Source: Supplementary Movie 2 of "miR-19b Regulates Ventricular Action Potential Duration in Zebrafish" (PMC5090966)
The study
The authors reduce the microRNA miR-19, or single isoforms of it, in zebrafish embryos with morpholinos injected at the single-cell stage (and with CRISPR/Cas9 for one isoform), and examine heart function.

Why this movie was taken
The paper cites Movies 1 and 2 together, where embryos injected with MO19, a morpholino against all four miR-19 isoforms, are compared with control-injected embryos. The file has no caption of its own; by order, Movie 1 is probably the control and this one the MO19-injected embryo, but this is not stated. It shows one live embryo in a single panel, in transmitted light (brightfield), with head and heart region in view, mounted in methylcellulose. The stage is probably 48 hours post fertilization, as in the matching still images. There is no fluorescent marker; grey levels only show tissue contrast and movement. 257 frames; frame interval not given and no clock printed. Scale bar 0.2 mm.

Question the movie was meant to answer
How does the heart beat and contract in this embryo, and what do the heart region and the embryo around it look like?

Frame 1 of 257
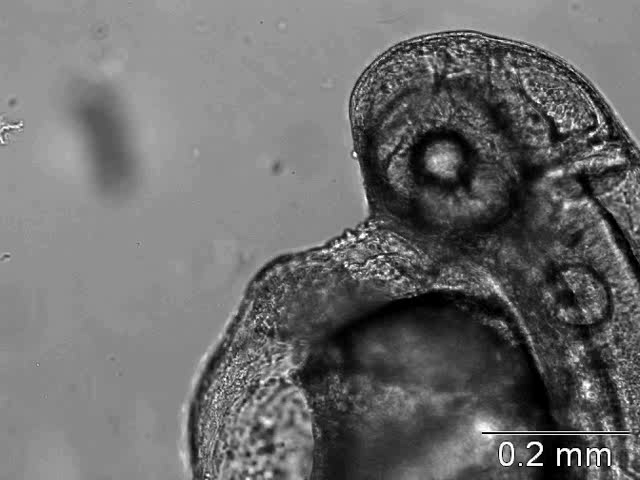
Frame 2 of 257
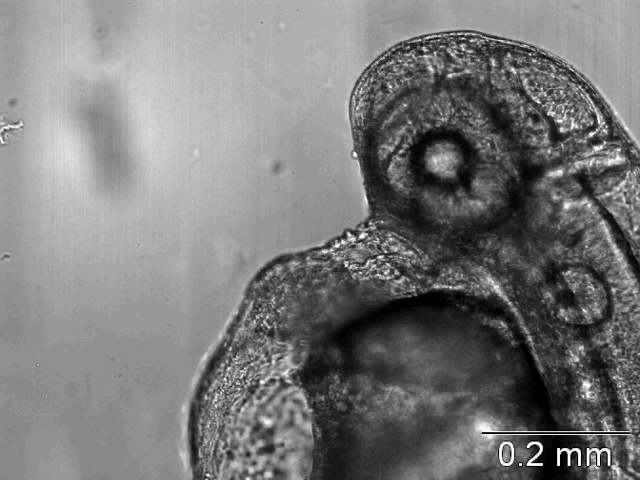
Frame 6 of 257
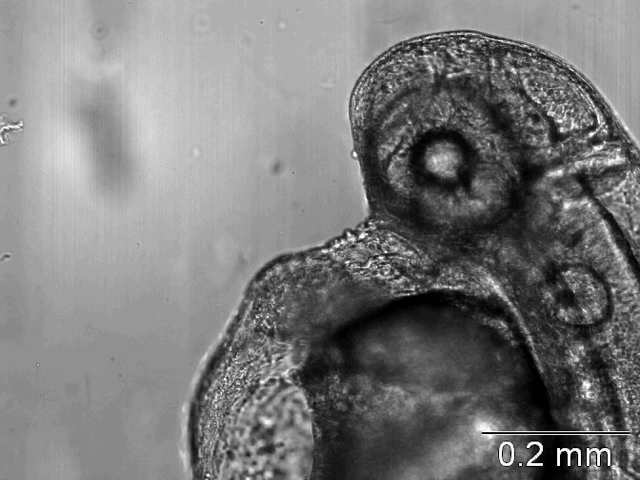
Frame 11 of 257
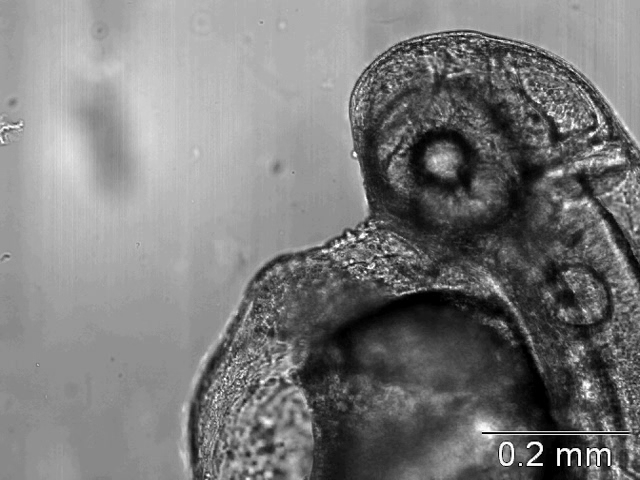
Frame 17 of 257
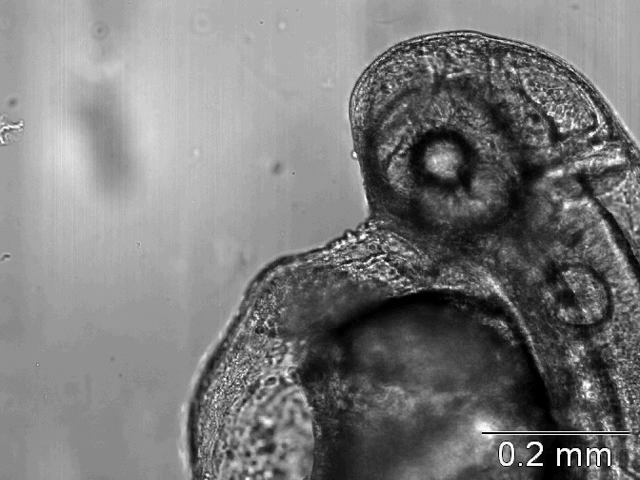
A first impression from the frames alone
The order of the two movements is ambiguous: the throat narrowing may follow the main stroke, not lead it. The notes treat the throat narrowing as the first step because its fastest phase comes about five frames before each stroke. In a cycle of about 21 frames, the same phase comes about 16 frames after the previous stroke. In a zebrafish heart the throat end is normally the outflow, ventricular side, and the inflow lies toward the yolk. If that anatomy holds here, there are three readings. Activation may run backward, from outflow to inflow. The yolk-side chamber may be an atrium whose quick stroke opens and fills a throat-side ventricle, which then empties late and slowly. Or the throat tissue may not contract at all and is pressed as the neighbouring chamber refills. The narrowing takes about nine frames while the stroke starts within a few, which fits passive pressing or a very weak contraction better than a normal chamber beat. These readings imply different defects: ectopic pacemaking, long atrioventricular delay, or one working chamber.

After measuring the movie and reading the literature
Throat-end tissue narrows after the main heart stroke
In this one slow-beating zebrafish embryo, each heart stroke starts at the yolk end and reaches the throat last, and the slow throat narrowing is timed to the stroke before it, which fits the normal chamber order, although the film cannot prove that the throat tissue contracts by itself.

What cannot be tested comes first. This brightfield film has no voltage, calcium or chamber marker, so electrical order, chamber identity and active contraction stay inferred. The timing test was not run on the control.

The question was whether the slow narrowing under the throat leads or follows the main stroke. Both movements are real and recur through the film of one embryo, with 12 stroke marks about 21.2 frames apart. Slight irregularity in the rhythm helps to order them. Over 11 intervals, the time from the previous stroke to narrowing is 15.2±0.15 frames and independent of interval length; the time from narrowing to the next stroke is 6.0±0.41 frames and takes up nearly all the variation. The result held in 36 of 36 settings, which reuse the same 11 intervals. If the throat had triggered the stroke, the opposite would be expected.

The stroke itself has a direction: the yolk-end neck moves about 1.6 frames before the throat. The measured spreads are so small that this must hold in 12 of 12 strokes. Together these make backward activation unlikely, with the limit that wall motion can be tethered and is not activation.

A passive throat is harder to dismiss, because refilling of the neighbour is also locked to the previous stroke. On one line across the throat, narrowing begins about 10 frames after the mark, when the smooth area is about 80% refilled. On a second line it begins at about 8 frames, with refilling only about 57% done. Optical flow in the throat even suggests area loss during the stroke, when the wall tracks show widening. I favour the tracks, but the disagreement is unresolved. The control embryo supports a ventricle: its ring-shaped chamber also fills quickly and narrows slowly, over about 6-7 of 12.64 frames. The slow speed alone is therefore no sign of a failed chamber.

The best explanation, about 75% likely, is the ordinary order of inflow, atrium, then ventricle in a slow and swollen heart. The nearest paper opened describes this order in wild-type and bradycardic isl1-mutant embryos. The source paper reports the slow rate, edema and long ventricular action potentials, and shows chamber M-modes only under terfenadine; no undrugged atrioventricular timing appears in the parts I read. Its supplement labels this film MO19b, not MO19, and its labelled MO19b heart fits the chamber assignment.

The gap from stroke to narrowing is 8-10 frames here against about 5 in the control, but 0.38-0.47 against about 0.4 of the cycle. Slow rate alone may explain it. Undrugged Tg(myl7:GFP) embryos filmed at matched rates would decide.

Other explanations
R1. Backward activation from throat to yolk end, about 5%. Against: neck before throat in 12 of 12 strokes; pre-stroke gap takes up the interval variation (11 intervals). For: the short apparent lead. Wall motion can be tethered and is not electrical activation.
R2. Passive throat, pressed by the refilling neighbour or recoiling, about 18%. The timing test cannot exclude it, because refilling is also locked to the previous stroke. For: refilling and narrowing overlap, and on the second track line narrowing begins when refilling is only about 57% done. Against: on the first line about 80% is done; narrowing is steady, not fastest at first; the control has a similar waveform.
R3. Artefact of focus or frame timing, about 2%. It repeats every cycle, and random frame drops should load the longer forward gap, not the shorter one. Out-of-plane motion may distort the widths in both embryos.
An abnormal atrioventricular delay could exist on top of the best explanation; it is not established.

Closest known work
Nearest: PMC3473062 (passages opened): in wild-type and bradycardic isl1-mutant embryos contraction starts at the inflow, continues in the atrium, then the ventricle, by kymograph. Same order and slow rate; different gene. 
PMC3751826 (passages opened): atrial contraction, pause, then ventricular contraction at 20-30 hpf; atrial systole gives forward flow. Wild type. 
PMC8558220 (passages opened): conduction delay between chambers from 36 hpf. 
PMC5090966 (source, passages opened): slow rate, long action potential, drug-induced block. 
Left as new: only the order and timing in this one morphant embryo, which is an expected case and no new principle.

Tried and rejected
Optical-flow area in the throat was judged noisy and set aside, but it disagrees with the wall tracks and is listed as evidence against. The wall-track script crashed on a third line, so only two lines are reported. The onset map has scattered early patches and is invalid in the lower throat, where the slow movement triggers it. Automatic wall minima in the control jumped between edges, so its timings are read from the folded kymograph. Movies 3 and 4: periodic motion and two unequal events per cycle of about 38 frames in Movie 4, chambers not assigned. Three of the literature searches returned mostly unrelated clinical papers, so absence from print was not shown.

